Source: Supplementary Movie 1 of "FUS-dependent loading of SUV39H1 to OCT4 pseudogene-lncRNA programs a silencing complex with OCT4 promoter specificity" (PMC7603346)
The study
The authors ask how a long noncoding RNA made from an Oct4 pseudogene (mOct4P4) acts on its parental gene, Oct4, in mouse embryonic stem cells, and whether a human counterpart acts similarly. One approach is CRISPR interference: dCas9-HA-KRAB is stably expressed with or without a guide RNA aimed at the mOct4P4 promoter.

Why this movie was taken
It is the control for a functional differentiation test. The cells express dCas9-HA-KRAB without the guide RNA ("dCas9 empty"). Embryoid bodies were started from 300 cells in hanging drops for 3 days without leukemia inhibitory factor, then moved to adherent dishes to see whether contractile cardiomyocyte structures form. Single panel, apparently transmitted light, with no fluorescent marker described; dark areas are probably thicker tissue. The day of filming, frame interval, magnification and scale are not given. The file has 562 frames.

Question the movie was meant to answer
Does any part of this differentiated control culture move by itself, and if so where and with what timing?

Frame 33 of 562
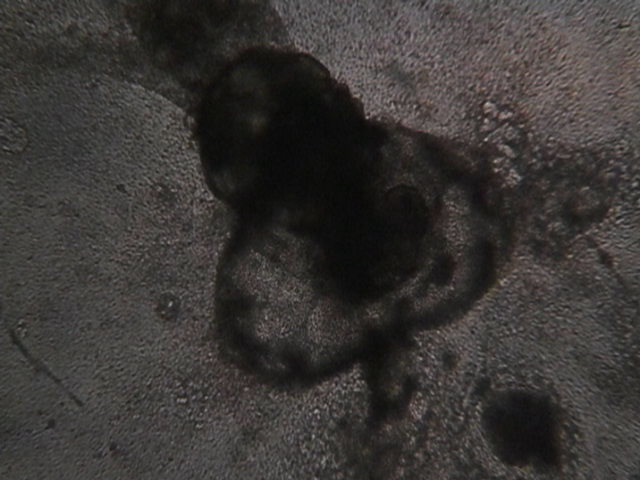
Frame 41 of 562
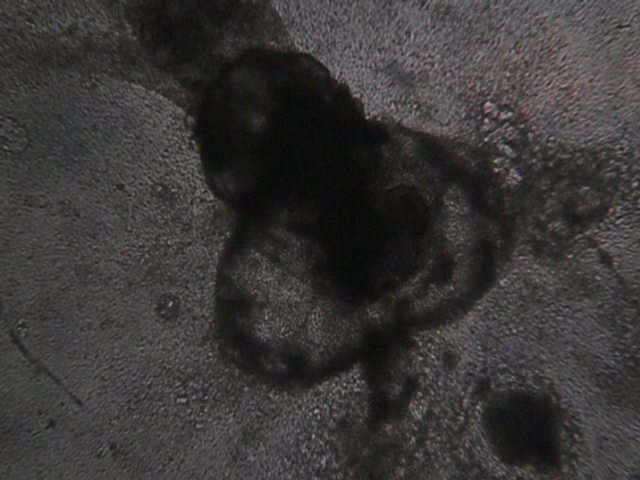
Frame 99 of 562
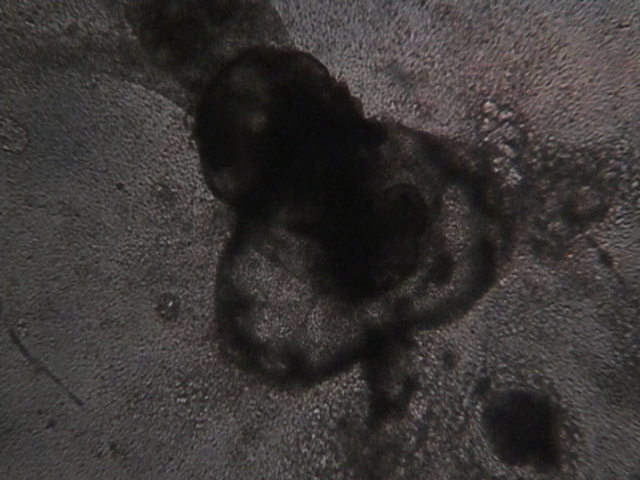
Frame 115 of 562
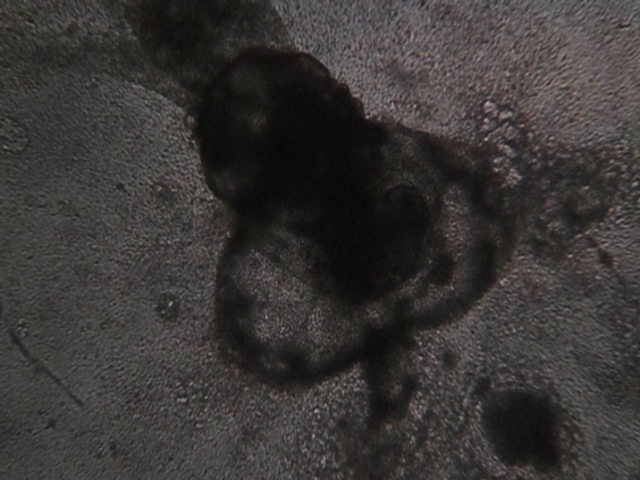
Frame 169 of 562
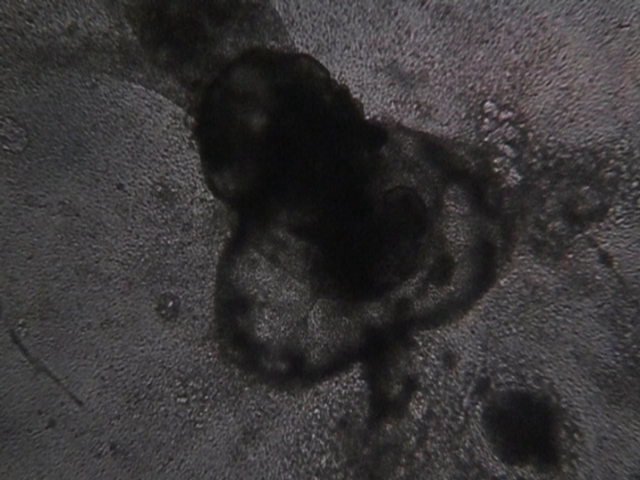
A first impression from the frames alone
Every beat moves through the tissue in the same order, starting at the border with the larger cyst. Seen and measured in the notes: the streaked border moves first, the lobe about half a frame later, the lower core about one frame later, and the smaller cyst's upper wall about one and a half frames later. In the beat followed at 321 to 329, release begins in the same order. Inference: a pacemaker lies near the larger cyst and excitation spreads from it, so each part contracts and lets go after a similar delay. The alternative is passive: one contracting spot pulls on viscoelastic tissue that follows late in both directions. The lags are close to or below the spacing of distinct frames (about two file frames), so they depend on averaging over the 15 beats.

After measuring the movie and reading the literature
Beating stem-cell tissue shortens in fixed order
In the one beating clump of mouse stem-cell tissue filmed, every measured beat shortened tissue at a fluid-filled cyst first and at the dense core about a frame later, but the film cannot tell a travelling heartbeat signal from tissue being dragged along.

The order of contraction in this beating embryoid body is real; its cause is not settled, and the deciding test leaned partly against the conduction reading.

The file has no repeated frames: odd and even steps are equally different and motion advances at every frame. There are 15 beats, 35 to 40 frames apart, of which 14 could be measured and 11 are clear of stage jolts.

Timed by first movement, the reader's order (border, lobe, lower core, smaller cyst's upper wall) holds in 12 of 14 beats. Three things do not hold. Release follows that order in 0 of 11 clean beats: the border lets go first in 10 and the lobe last in 10. The larger cyst's lower wall starts moving together with the border. And the lobe reverses direction within the beat, so another timing measure puts it last (0 of 14).

Movement alone does not show which tissue shortens, so I measured distances between tissue points. Segments at the larger cyst shorten before the lower core-lobe segment in 14 of 14 beats, and still do when the points are moved at random. Motion made artificially simultaneous does not produce this order, and jolts moved all image rows on the same frames.

Is the core contracting by itself or being dragged? A passive smoothed copy of the cyst's shortening fits the core's shortening better than a delayed copy in every bootstrap (residual 0.007 against 0.025). A slower active twitch would look the same. On the other side, some distant parts fit a delay better, several parts reverse direction, and a second motion time course carries 21% of variance. A late shortening between border and core, which first seemed to favour a second zone, also appears in the simultaneous null and is dropped. I put two active zones at 50% and a single puller at 30%. A pacemaker and conduction remain inference.

The reader's last step is probably passive: the small cyst's wall moves outward, and its gap to the lobe stretches while the core segment shortens, neither consistently first.

The knockdown movie has no beat to compare, so this concerns one body. The paper counts contracting outgrowths in Fig. 1h, and Supplementary Fig. 1c appears to show this body at day 10; timing is not mentioned in the passages read. The nearest paper opened, PMC7511828, already shows ordered motion that need not match electrical order. What is new is one more case, of modest interest. Calcium imaging with contraction blocked would decide.

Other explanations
1) One contracting place at the larger cyst, everything else viscoelastic: about 30%. For: the low-pass wins for lower core-lobe strain with both drivers (60/60 each), and for lower core x (0.014 vs 0.028) and lobe x (0.034 vs 0.087). A border trace plus a signed low-pass term reproduces even some reversals (border y 0.033, upper wall y 0.016). Against: that flexible model still fits lobe y (0.172) and upper right core (0.190-0.214) poorly; lower core y and ULlobe x favour delay (0.022 vs 0.036; 0.067 vs 0.122).
2) Near-simultaneous excitation with different local twitch speed or excitation-contraction delay: about 20%. For: the core waveform is a slightly smoothed cyst waveform; in hiPSC sheets motion order need not equal electrical order (PMC7511828). Against: nothing here; inseparable from conduction without calcium or voltage. It overlaps with the best explanation when two zones are active.
3) Out-of-plane tilt producing the up-left shift at t=4-7: plausible part of the late phase (about 30% for that phase); untested in a single focal plane.
4) Repeated frames, drift, shutter or tracking bias as the cause of the order: under 3%.

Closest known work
Nearest: PMC7511828 (opened): hiPSC-cardiomyocyte sheets, motion vectors with field potentials. Same: ordered contraction and relaxation read from label-free video, with a region suspected of passive stretch. Different: flat human monolayer; spontaneous contraction began at multiple sites and not in electrical order; has the electrical record missing here.
PMC10915086 (opened): mouse stem-cell-derived pacemaker cells from embryoid bodies re-seeded on electrode arrays. Same: activity spreads from a pacemaker area. Different: electrical, dissociated layer, 0.02-0.03 m/s quoted; no strain.
PMC8886216 (opened): beating-culture video clustered by region, delays of 100-160 ms in one irregular stretch. Different: those delays vary over time.
PMC7552607 (opened): chick heart-fragment pairs, many beating with delays over 33 ms. Different: joined fragments.
PMC10643565 (opened): 3D cluster contractility by focal plane; no propagation in the passages read.
Left as new: only a strain sequence, cyst then core, in one intact cystic mouse embryoid body. No paper on that was found in ten searches judged by titles and abstract openings, which is weak evidence of absence.

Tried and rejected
The late border-lower core shortening as proof of a second zone: rejected, the null gives a similar late peak. Projection on peak direction: misplaces the lobe. First delay/low-pass fit and first synthetic null in a check used the wrong axis as driver; discarded and redone; the a check plot title has x and y swapped. Divergence-rate maps were noisy in the opaque core. The bootstrap on 0.2 px crossings failed on missing values. No conversion to seconds or mm/s: no frame rate or scale.

